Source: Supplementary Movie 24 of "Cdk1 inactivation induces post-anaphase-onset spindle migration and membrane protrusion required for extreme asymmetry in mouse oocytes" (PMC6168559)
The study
The authors film live mouse oocytes through the first meiotic division, with or without small-molecule inhibitors, to study how the spindle, the actin cytoskeleton and the cell surface behave around anaphase and how the unequal division comes about.

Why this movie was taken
It is part of a test of which actin nucleator matters late in meiosis I. A single oocyte, isolated from its surrounding cells, was treated with CK666, an inhibitor of the Arp2/3 complex, from 6 h after germinal vesicle breakdown. Green is the spindle (microtubules, most likely labelled with SiR-Tubulin, as in the paper's similar movies), shown as a maximum projection of a confocal stack. Grey/white is F-actin (UtrCH-mCherry probe), shown as a single plane. Chromosomes are not labelled. One panel; 13 frames, 5 min apart. The printed clock is hours:minutes relative to anaphase-onset, from -00:20 to 00:40. No scale bar is visible in the frames seen.

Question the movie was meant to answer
When Arp2/3 is inhibited, what happens to the spindle, the F-actin in the cytoplasm and cortex, and the shape of the oocyte over this period?

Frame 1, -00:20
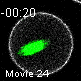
The mouse oocyte must discard half of its homologous chromosomes into a tiny polar body while keeping nearly all its cytoplasm, so it has to bring its spindle from the centre to the surface before it divides. The spindle has no centrioles. From other work, formin-2 and Spire build a cytoplasmic actin mesh that, with myosin, helps move it, while Arp2/3 builds branched actin, notably in the cortex, where it helps thicken the cortex and form the cap over the chromosomes. CK666 was added after germinal vesicle breakdown, so this cell tests what late meiosis I can still do without normal Arp2/3 activity.

Twenty minutes before anaphase, the oocyte holds a compact, bipolar spindle with no sign of midzone elongation, as expected of late metaphase I. The spindle lies off-centre along a roughly radial axis, its leading pole close to the cortex but apparently still short of it, so migration seems well advanced but incomplete. Cortical F-actin forms a thin, continuous ring with no evident cap facing that pole; Arp2/3 inhibition could explain this, but so could the remaining gap to the cortex, and this movie has no untreated cell for comparison. Cytoplasmic F-actin is faint and grainy but clearly above the signal outside the cell, which gives a baseline for later change, though part of it may be unbound probe. The cell is still round, without protrusion or furrow.

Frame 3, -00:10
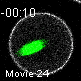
The oocyte is still in late metaphase I, and its spindle appears to be creeping the last stretch toward the surface. Both poles shift slightly the same way along the spindle axis while the nearby cortex stays put, so the whole spindle is moving rather than elongating. The shift is only a few percent of the cell's diameter in ten minutes and close to the limit of measurement, and the gap to the cortex is approximate because a projected spindle is overlaid on a single actin plane. If real, it suggests that some slow transport persists with Arp2/3 inhibited, probably driven by the formin-2/Spire mesh and myosin, though the faint cytoplasmic F-actin cannot show those forces.

The spindle keeps its compact shape, consistent with homologues still held together before separase activation. Cortical F-actin remains a thin ring, with patchiness that varies between frames but no sustained cap near the leading pole, and the cell has no protrusion or furrow.

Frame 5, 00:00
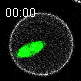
The oocyte has probably just entered anaphase I, and two signs appear together. Small gaps open in the microtubule signal on both flanks of the spindle's midregion, where five minutes earlier it was continuous. With APC/C active and separase cutting the cohesin along chromosome arms, homologues are expected to start moving apart and the overlapping microtubules to reorganise into a midzone. The chromosomes are unlabelled, so the timing rests on the clock and this equatorial thinning.

The cytoplasm also gains F-actin: its average signal, flat until -00:05, steps up by roughly 15–20% across the deep cytoplasm, including behind the inner pole. In untreated mouse oocytes cytoplasmic F-actin also rises sharply at anaphase onset and is thought to propel the spindle (PMC7341875). Here the rise comes with Arp2/3 inhibited, so formins are the likely source, though the nucleator is not labelled and a small change of focal plane could contribute.

The spindle has barely lengthened. Its outer pole sits very near the cortex and its centre is slightly further from the far side, so the slow drift continues. Cortical F-actin remains a thin, patchy ring without a cap, and the cell is still round.

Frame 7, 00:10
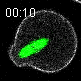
The oocyte now breaks its round symmetry, starting a polar-body-like protrusion even with Arp2/3 inhibited. By 00:05 the cortex has flattened on both flanks of the outer spindle pole. By 00:10 a broad bulge stands out beyond abrupt shoulders, and the rest of the cell has rounded up and shifted away from it.

The spindle has narrowed and lengthened by about a tenth, and the equatorial gaps persist, supporting anaphase with midzone reorganisation. By 00:05 it lengthens mainly because the inner pole reaches back into the cytoplasm. By 00:10 the whole spindle lies about 4% of the cell's diameter further from the far cortex, partly because the cell body itself moved away. Cytoplasmic F-actin stays at the raised level it reached at 00:00.

The bulge's F-actin is faint and ragged, while the adjoining cortex is brighter in places. This fits actomyosin tightening around the bulge's base and pressing cytoplasm out through a weaker cortex, though myosin and tension are unmeasured. From other work, spindle migration after anaphase onset is what induces the protrusion (PMC7341875). Here the outer pole still sits near the bulge's base, with a gap to the cortex wider than at 00:00, so simple pole contact does not explain the bulge, but a push carried through cytoplasm or actin remains possible.

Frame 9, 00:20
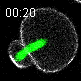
The oocyte is now in cytokinesis, closing off a polar-body-sized compartment despite Arp2/3 inhibition. By 00:15 the broad bulge has gained a neck, and by 00:20 the furrow reaches both spindle flanks and gives the spindle a slight waist. A RhoA-driven ring of formin actin and myosin, positioned by midzone signals, probably drives this, but neither is labelled. The furrow is not shown to be sealed, as microtubules still span it.

The equatorial gaps have filled, consistent with midzone bundling, and the spindle is thinner and about a tenth longer. Its outer half now lies inside the protrusion. The outer pole moved most, but the inner pole also moved away from the far cortex, so the spindle both elongated and translocated. Between 00:05 and 00:15 its centre moved outward about four times faster, relative to the far cortex, than before anaphase, though the cell's change of shape adds to this. Cytoplasmic F-actin stays raised by about 15%, so an actin push remains available with Arp2/3 inhibited; the spindle entered after the bulge had appeared, which does not show which drives which.

The protrusion's F-actin, ragged at 00:10, is rebuilt by 00:15 and thick beside the outer pole by 00:20. This resembles cortex reassembly in a bleb, through formins or residual Arp2/3 activity.

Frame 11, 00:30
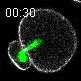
The oocyte is in late cytokinesis: its ring keeps tightening with Arp2/3 inhibited, squeezing the spindle's midzone into a narrow bridge. The waist shrinks at 00:25 and is about half its 00:20 width by 00:30, with F-actin crowding its flanks. Microtubules still cross it, so the polar body is nearly partitioned but not shown to be sealed.

The visible spindle no longer lengthens and looks shorter by 00:30, though tilt in depth may account for part of this. The inner half thins, its pole frays and recedes toward the furrow, consistent with microtubule loss as Cdk1 activity falls in anaphase. The outer half bends slightly at the waist by 00:25, then swings away from the outer cortex and becomes a compact mass, nearly parallel to the division plane. The bridge probably acts as a hinge, with cytoplasmic flow or confinement turning this half.

The polar body flattens along the oocyte, and its F-actin cortex becomes smoother and more continuous, its thick outer segment thinning by 00:30. In the oocyte's cytoplasm, F-actin is still raised at 00:25 and starts back toward its pre-anaphase level by 00:30, as the spindle's outward movement ends.

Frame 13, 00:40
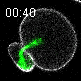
The oocyte holds its polar body behind a narrow microtubule bridge, while the spindle half inside the polar body unfolds. This half stretches along the division plane by 00:35, then reaches and fans out against one end of the polar body by 00:40. The path along both halves is then slightly longer than at 00:20, so its compactness at 00:30 was probably partly tilt in depth, though late midzone sliding could contribute.

Thick F-actin appears beside the spindle half, first on the partition at 00:35, then at the polar body's end at 00:40, while the previously thick outer segment thins. Chromosomes near the pole may be inducing it through Ran-GTP, with formins or residual Arp2/3 building the filaments; chromosomes are unlabelled, and cortical drift through the imaging plane is an alternative.

The inner half keeps thinning and fraying, consistent with disassembly. The bridge narrows little further and abscission is not shown. Cytoplasmic F-actin is back at about its pre-anaphase level, so its rise was a transient that spanned spindle entry and furrowing. With CK666 present, this cell still divided unequally in form.

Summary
A mouse oocyte divides unequally by bringing its acentriolar spindle to the surface and pinching off one homologue set with little cytoplasm. From other work, formin-2/Spire actin and myosin help move the spindle, while Arp2/3 builds branched cortical actin.

In this CK666-treated oocyte, a compact, off-centre spindle crept outward from -00:20 to 00:00 by about 4–5% of the cell's diameter. At 00:00 equatorial gaps fit anaphase onset, and cytoplasmic F-actin stepped up by roughly 15–20%. The cortex flanking the outer pole flattened by 00:05, and a broad bulge with ragged F-actin stood out by 00:10. Between 00:05 and 00:15 the spindle moved outward about four times faster than before, relative to the far cortex, and by 00:20 its outer half lay inside the protrusion while a furrow closed, presumably driven by a formin-actin and myosin ring. By 00:30 the furrow had squeezed the midzone into a narrow bridge and cytoplasmic F-actin was returning to its starting level. By 00:40 the outer spindle half reached along the polar body to a region of thick F-actin, while the inner half thinned and frayed. Abscission was not shown.

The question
The movie answers most of it. With CK666 present, this oocyte's spindle elongated, moved into the protrusion and was constricted at its midzone (00:05–00:30). The round cell bulged and furrowed, forming a small polar-body-like compartment (00:10–00:40). Cytoplasmic F-actin rose at 00:00, stayed raised to about 00:25 and was back near baseline by 00:35; an oocyte filmed in the same study with no inhibitor mentioned (Movie 6) shows a rise of similar size and timing. Cortical F-actin was a thin ring without a cap before anaphase, ragged over the bulge at 00:10, rebuilt by 00:15 and locally thick by 00:20 and 00:40. In Movie 6 the cortex over the pole was already 1.2–1.4 times brighter than elsewhere before anaphase and about twice as bright by 00:05, so a weak early cap may reflect Arp2/3 inhibition, though display settings and spindle position differ. One treated cell without a measure of inhibition cannot show that Arp2/3 is dispensable. In other work, CK666 acting through maturation disturbed spindle migration and the cap (PMC3072972), so late treatment may spare earlier steps.

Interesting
First, the cytoplasmic F-actin rise began with anaphase, before any change of shape, despite CK666. Formins could build it and propel the spindle, but the nucleator is not shown. I am fairly sure of the rise. Formin inhibition, with volumetric F-actin imaging, would test its source and role.

Second, the bulge preceded spindle entry, and its F-actin was ragged before being rebuilt. Cytoplasmic pressure might open a bleb-like protrusion that then admits the spindle, or the advancing spindle and actin might press it out. The order is clear; the cause is a guess. Imaging membrane, myosin and F-actin in 3D, with local cortical ablation or myosin inhibition, would test it.

Third, thick F-actin formed beside the outer spindle half, at the outer cortex (00:20), the partition (00:35) and the polar body's end (00:40). The known chromatin signal runs through Ran-GTP and Cdc42 to N-WASP and Arp2/3 (PMC3690527), so residual Arp2/3 or a formin route could explain it. I am moderately sure of the enrichment, as the polar body may also drift through the focal plane. Chromosome labelling, formin inhibition and dominant-negative Ran would test it.

